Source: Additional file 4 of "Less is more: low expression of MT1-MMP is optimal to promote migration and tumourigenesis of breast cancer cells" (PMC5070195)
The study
The authors made MCF-7 human breast cancer lines that stably overexpress different amounts of MT1-MMP, a membrane-bound protease that can cut extracellular matrix, and compared matrix degradation, migration, viability, behaviour in 3D culture and behaviour in chicken embryos.

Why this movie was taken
It is one of four matching movies (parental MCF-7 and lines C1, C2 and C3). This one is C1, the line with the highest MT1-MMP transcript level of the three. Cells express zsGreen (green, fills the cytoplasm) and were seeded on a coverslip coated with Alexa594-labelled gelatin (red); local loss of red signal is the readout for gelatin degradation. Control medium with 0.1 % DMSO, 37 °C, 5 % CO2. Single overlay panel, fluorescence microscope, 10× magnification, one frame every 10 min for about 20 h; printed clock in hours:minutes, 00:00 to 19:50. Scale bar 100 µm.

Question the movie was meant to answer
Do cells of this line move over the gelatin, and how far, and does the gelatin signal associated with them change over time?

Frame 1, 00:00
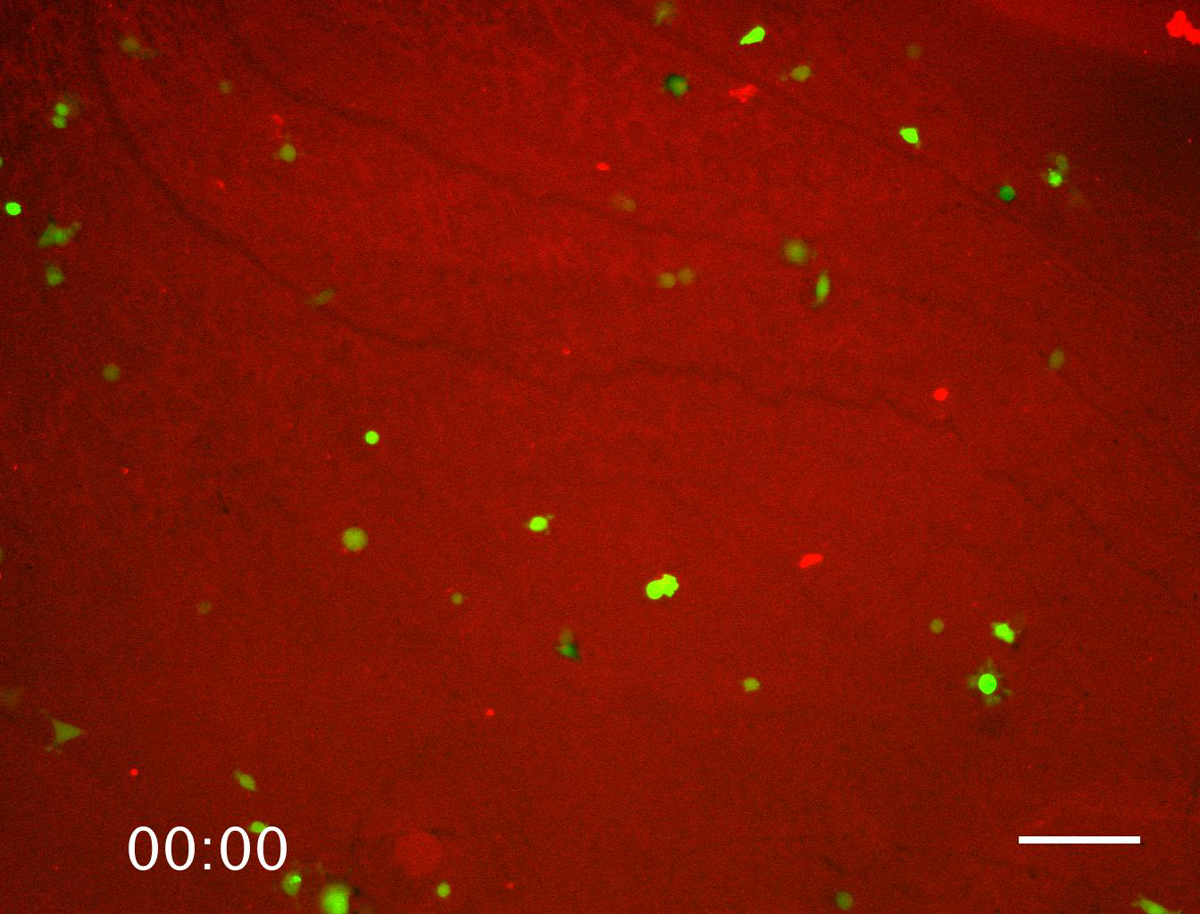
These are MCF-7 breast cancer cells, an epithelial line that normally makes little or no MT1-MMP and moves poorly, here engineered to overexpress it. MT1-MMP is anchored in the plasma membrane with its catalytic domain outside, so it cuts matrix only where the cell touches it or very close by. In other invasive cells it is delivered to adhesions and invadopodia, and its cleavage of collagen and gelatin clears a path. The labelled gelatin therefore keeps a record: a lost patch marks where a cell has digested or pulled away the coat, and a trail would link proteolysis to movement.

At the start the cells are sparse and mostly single or in pairs, so each can be followed against its own matrix. Many are still round, as expected of recently seeded cells, while a few have spread into triangular or elongated shapes and one extends short processes all around its body. zsGreen varies widely between cells, reflecting expression and cell thickness; it does not report MT1-MMP level.

The gelatin is largely continuous. A few cells, however, already sit over or beside small dark spots, possibly early degradation before recording began. The long dark lines run independently of cells and are probably creases in the coating, and the bright clumps are probably gelatin aggregates.

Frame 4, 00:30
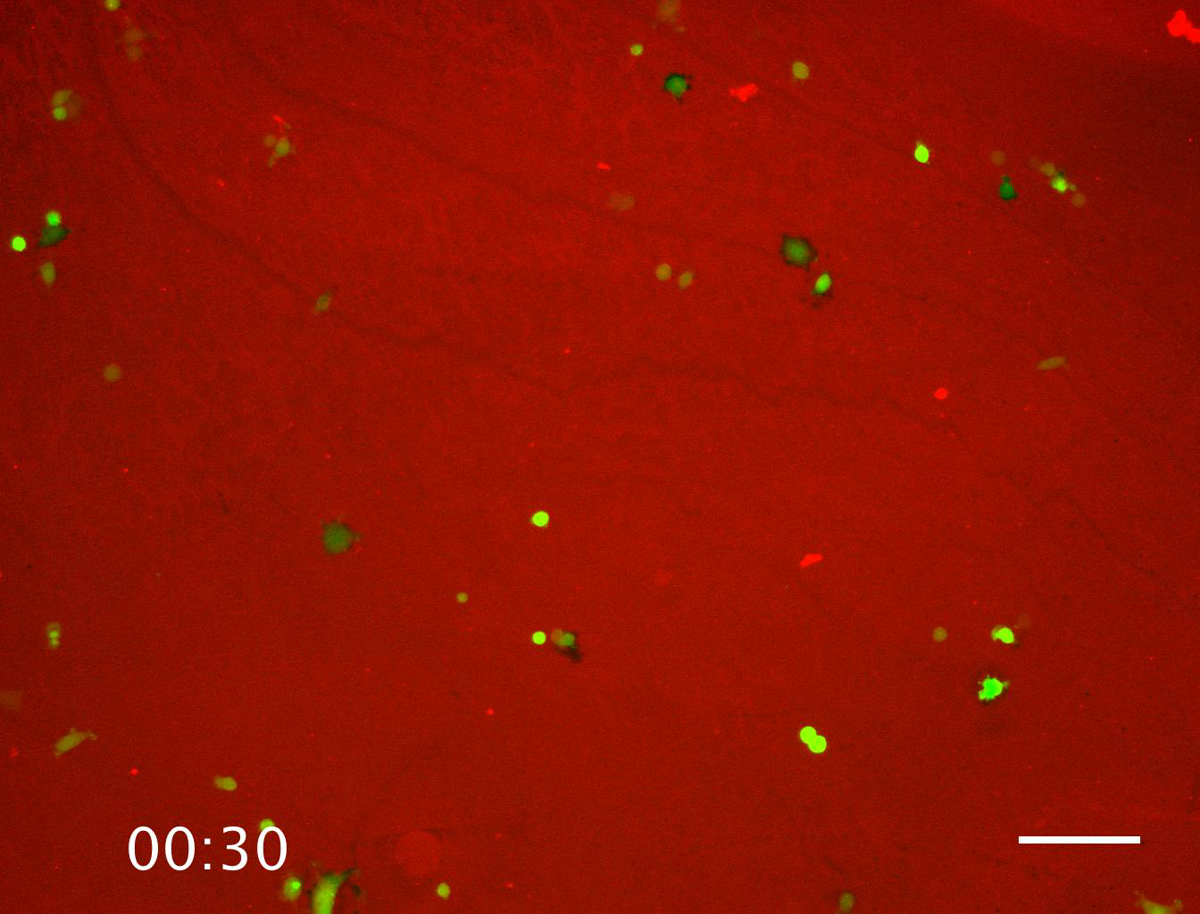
Several attached cells begin removing the gelatin they touch, within 20 to 30 minutes and without travelling. Two large cells that sat over intact coating spread slightly and lose the gelatin signal beneath them; around one of them a dark rim reaches past the zsGreen, probably under a thin cell margin. Beside its smaller neighbour a dark patch also appears. Loss confined to the contact zone fits a membrane-anchored protease such as MT1-MMP acting at the ventral surface, although cells could also pull the gelatin away or take it up. This strengthens the earlier reading of the dark spots as degradation.

The longest displacements are probably not migration. A bright doublet and a round single cell each shift about 200 µm in roughly the same direction, far faster than epithelial cells crawl, and leave no trail. They are probably loosely attached cells carried by the medium; the single cell comes to rest beside a spread cell. Adhesion, not speed, so far accompanies gelatin loss.

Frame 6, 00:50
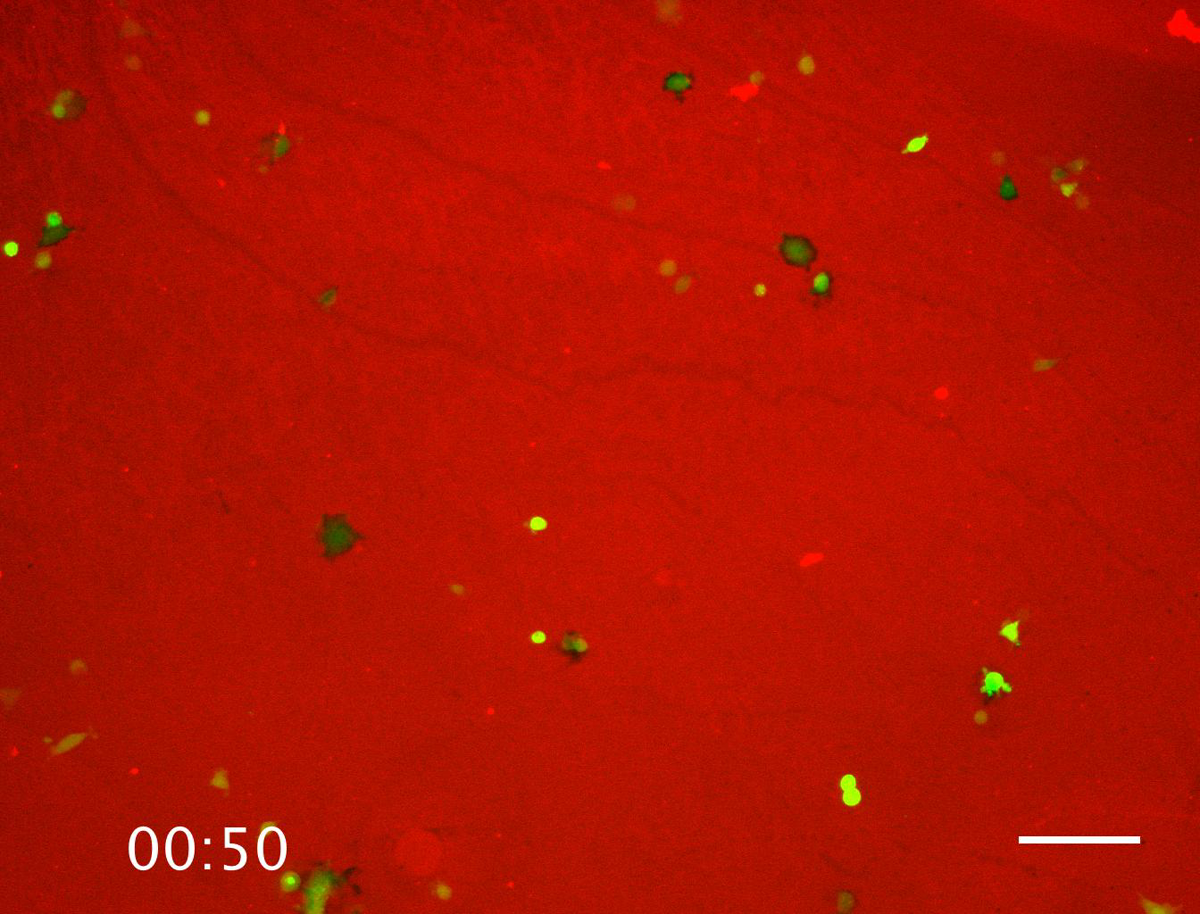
Adhesion and local gelatin removal continue to advance together. The isolated large cell spreads into a jagged star, and the coating beneath it darkens further. A cell in the small group beside a gelatin aggregate now has a new dark patch under and around it. Because the surrounding gelatin signal brightens everywhere at once, probably an imaging change, some contrast is exaggerated, but this patch's local shape supports real loss.

Two bright cells have begun to polarise: one goes from round to a two-pointed spindle, the other becomes triangular. This probably reflects actin-driven protrusion anchored by new adhesions. Neither has yet left a clear dark patch, so spreading may precede detectable degradation, or thick, bright cytoplasm may mask it.

One degrading cell shifts about 10 µm onto the patch it had cleared beside itself, a first hint of true crawling. The round doublet (about 50 µm) and several small round cells (up to about 200 µm) move without trails, which fits passive drift.

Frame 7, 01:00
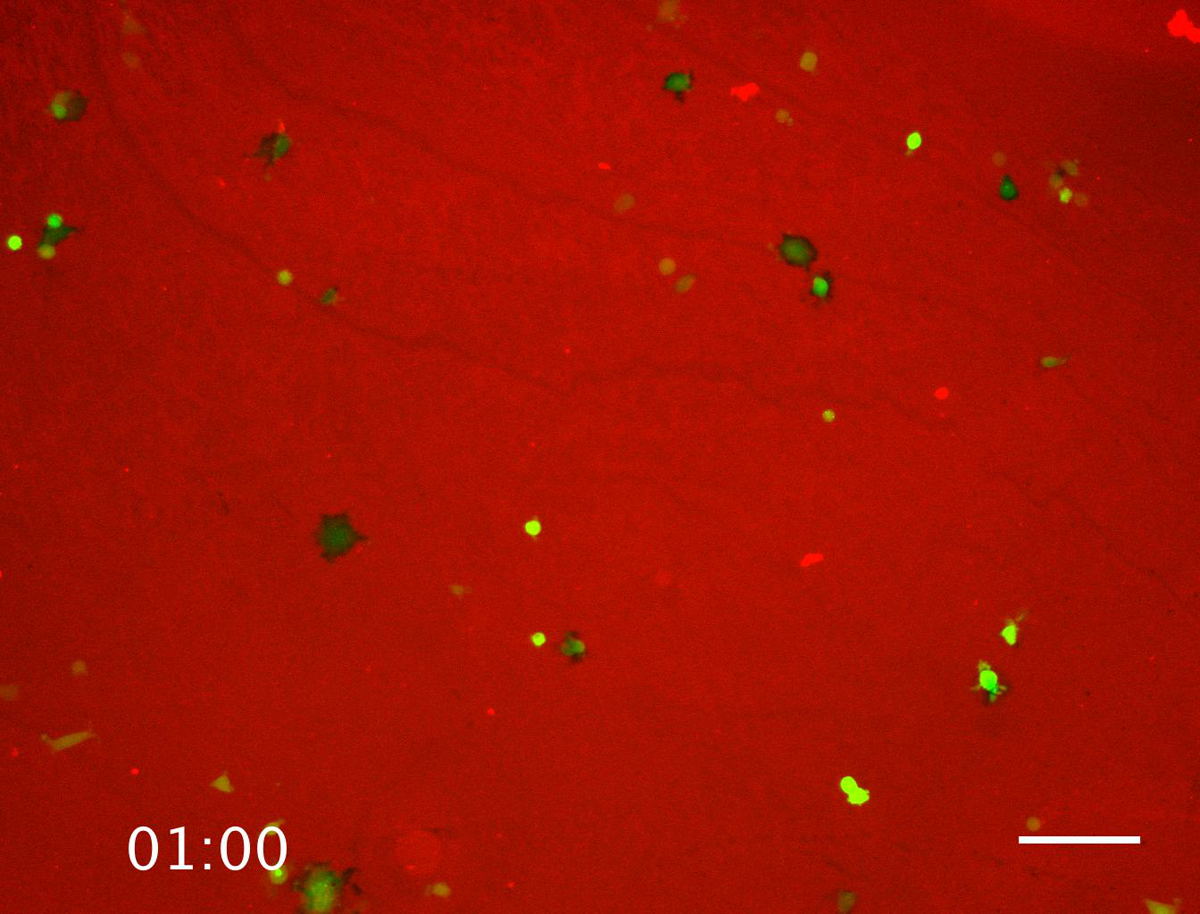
Gelatin removal is now spreading outward with cell protrusions. The cell beside the gelatin aggregate enlarges its dark patch within 10 minutes into a jagged, pointed area about 20 µm beyond its zsGreen-filled body. That outline looks like a spreading cell margin, so a thin lamella probably brings membrane-bound protease onto fresh matrix, though pulling on the coat could add to the loss. The bright cell with many processes rearranges them and now has a dark edge beside it, which supports spreading before visible degradation, at least in this cell.

Adhesion is still unstable elsewhere. The two-pointed spindle has rounded up again, so its polarity was only a transient probe, not the start of migration. Its triangular counterpart instead sends out a thin process. One member of the drifting doublet becomes lobed, suggesting that it is starting to attach.

The established degraders barely move. Two small round cells probably drifted about 120 to 150 µm in the same direction, without trails.

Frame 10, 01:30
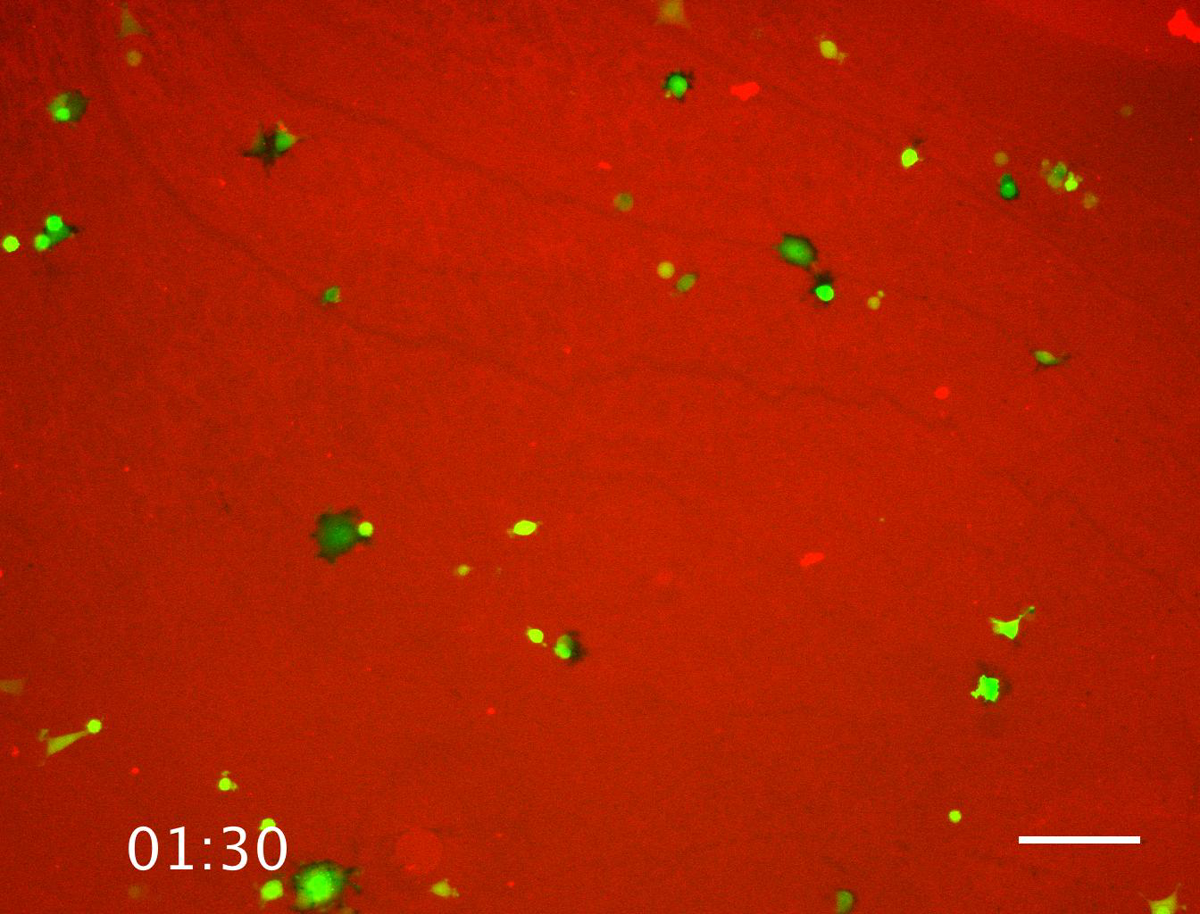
Spread cells now expose the matrix they have cleared. The cell beside the gelatin aggregate first extends over its dark patch, then draws its zsGreen-filled body toward the aggregate, uncovering a star-shaped area with little gelatin signal. Two other degraders also sit to one side of their dark patches after shifts of about 10 µm or less. Loss persisting where little zsGreen remains argues against masking by the cell body and fits proteolysis, probably by MT1-MMP, though a thin margin may remain there and pulling or uptake could contribute. These cells reposition locally; none leaves a trail.

Newer attachments keep probing: a bright round cell becomes two-pointed, and the triangular cell broadens between its corners, probably through renewed actin protrusion.

Drifting round cells come to rest against the large star-shaped cell and a spindle-shaped cell, perhaps by weak adhesion. The doublet drifts out of view, so its lobed shape did not mark stable attachment. The widespread zsGreen brightening is probably optical, not increased expression.

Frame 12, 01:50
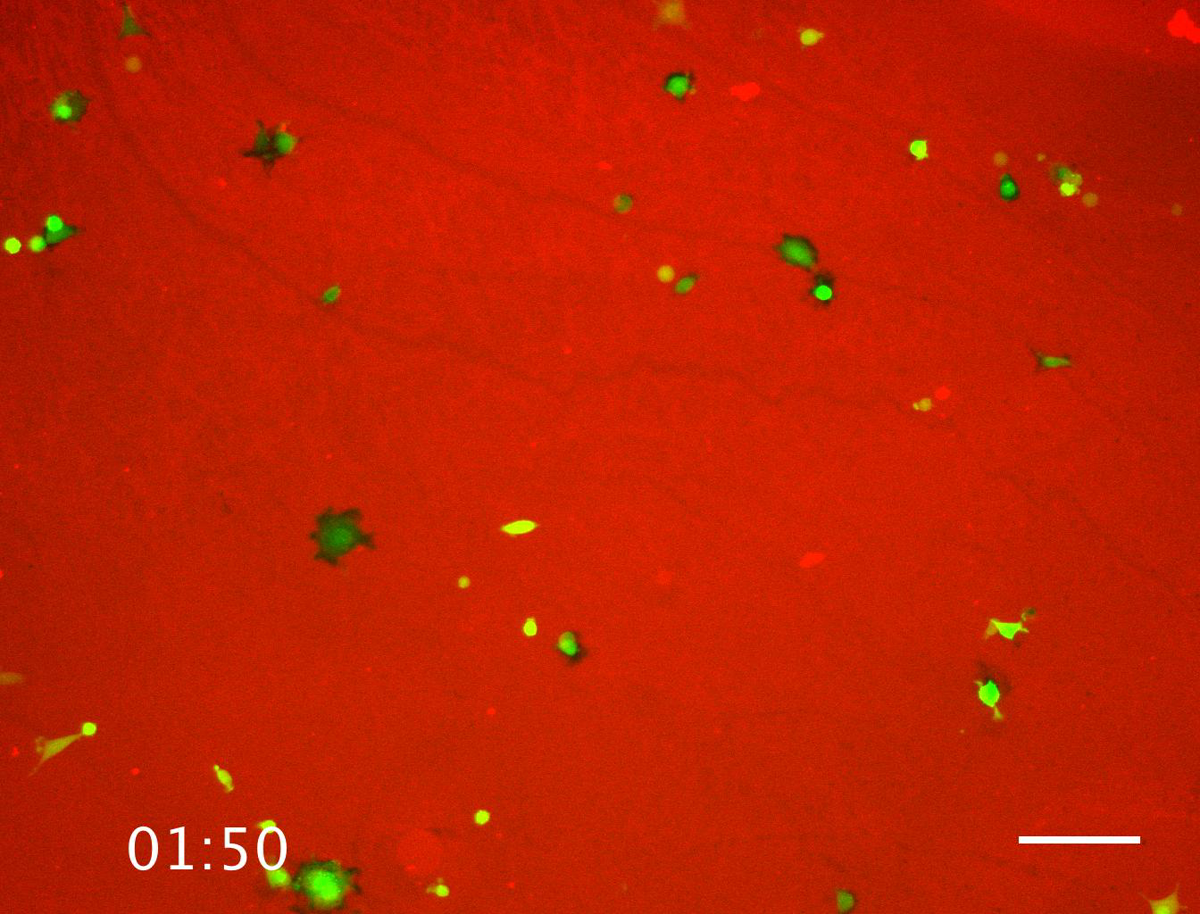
Attached cells convert probing into firmer spreading, and a newer adherent cell joins the degraders. The spindle cell near the crease flattens, its zsGreen thins, and jagged dark margins now flank it at both ends, as expected if protrusions bring membrane-bound protease onto fresh gelatin. The many-processed cell becomes polarised, sending out a long process away from its dark patch while its body shifts only about 5 µm, probably the start of actin-driven reorientation. The bright two-pointed cell elongates and holds its spindle shape, still without visible gelatin loss. Established patches keep growing in place: the large star-shaped cell does not move, yet the area it has cleared rises by roughly 15 % in 20 minutes.

The round cell resting against that star did not adhere, correcting the earlier suggestion. A round cell then appears along a straight path, consistent with it being carried about 130 µm per 10 minutes. Other loose cells travel the same way without trails, supporting passive drift. The spindle's round companion remains attached or trapped.

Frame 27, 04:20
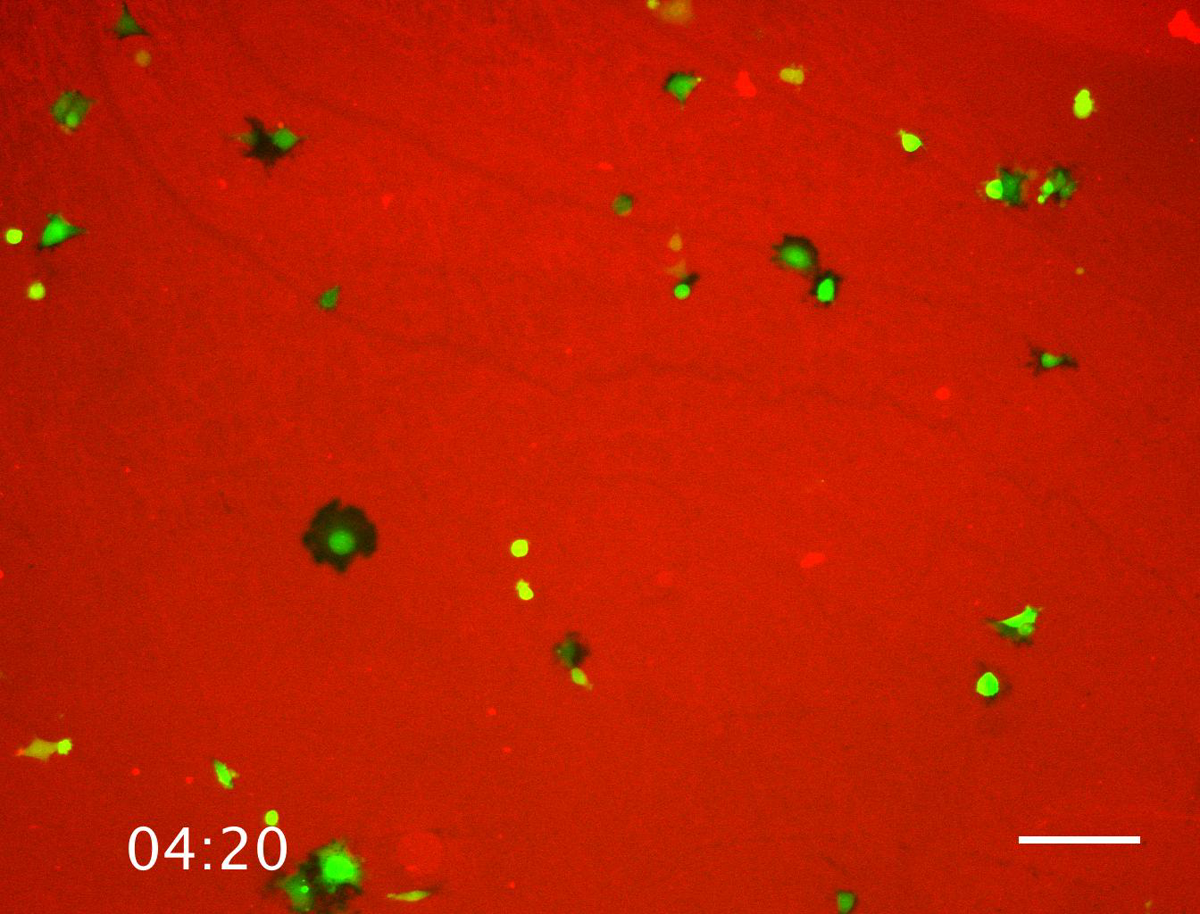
The adherent cells mainly clear gelatin in place, by widening their contact area, and the total cleared area roughly doubles. The isolated star-shaped cell stays put while the gaps between its points disappear, turning the star into a scalloped dark disc about 60 µm across. Its zsGreen concentrates centrally, probably because the lamella flattens and joins between protrusions; a partly retracted body would look similar.

Two cells divide over gelatin that keeps its signal. A dim sphere beside a small degrader becomes two equal touching bodies at 02:00, and another near the top does so at 03:10. Mitosis and early daughter re-attachment therefore need no visible degradation.

More cells join the degraders. The bright triangular cell gains a dark edge, the small degrader sits about 10 µm off a new dark patch, and an elongated cell near the lower-edge pair now lies along a faint streak. A compact bright cell near the upper-right group leaves its own faint patch by 03:00, then returns.

Polarity remains short-lived: the bright spindle soon rounded up, and the many-processed cell withdrew its process and rounded by 03:00.

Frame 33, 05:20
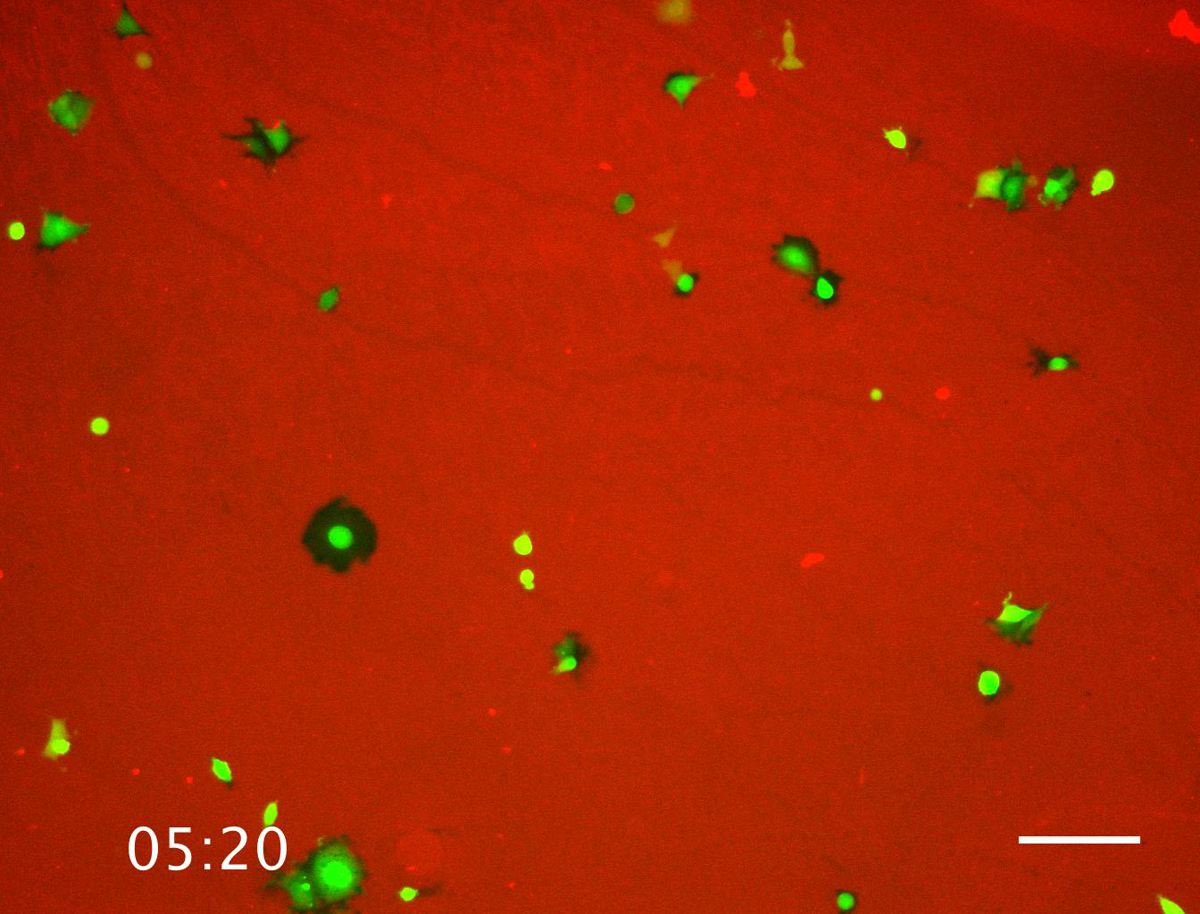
Cells again leave their cleared sites briefly, and this separates short-range motility from degradation. A bright, compact cell moves about 35 µm off its position within 30 minutes, exposing its faint dark patch, then comes back most of the way. The patch persists without the cell, so its thick cytoplasm had been masking real gelatin loss. No continuous trail joins patch and cell, so visible clearance probably needs longer contact than this excursion allowed, perhaps for protease to be delivered to new adhesions.

The fastest new loss is in the upper-right group, where the two degraders enlarge their footprints by more than a quarter within the hour while a bright round cell spreads beside them without visible loss of its own. The spindle cell's body shuttles about 10 to 15 µm between its dark margins, probably by alternating contraction toward opposing adhesions. The isolated disc stays about 61 µm wide but fills more of its remaining notches, while its zsGreen gathers more tightly at the centre.

Elsewhere, a dim daughter of the 02:00 division flattens against the small degrader and its patch.

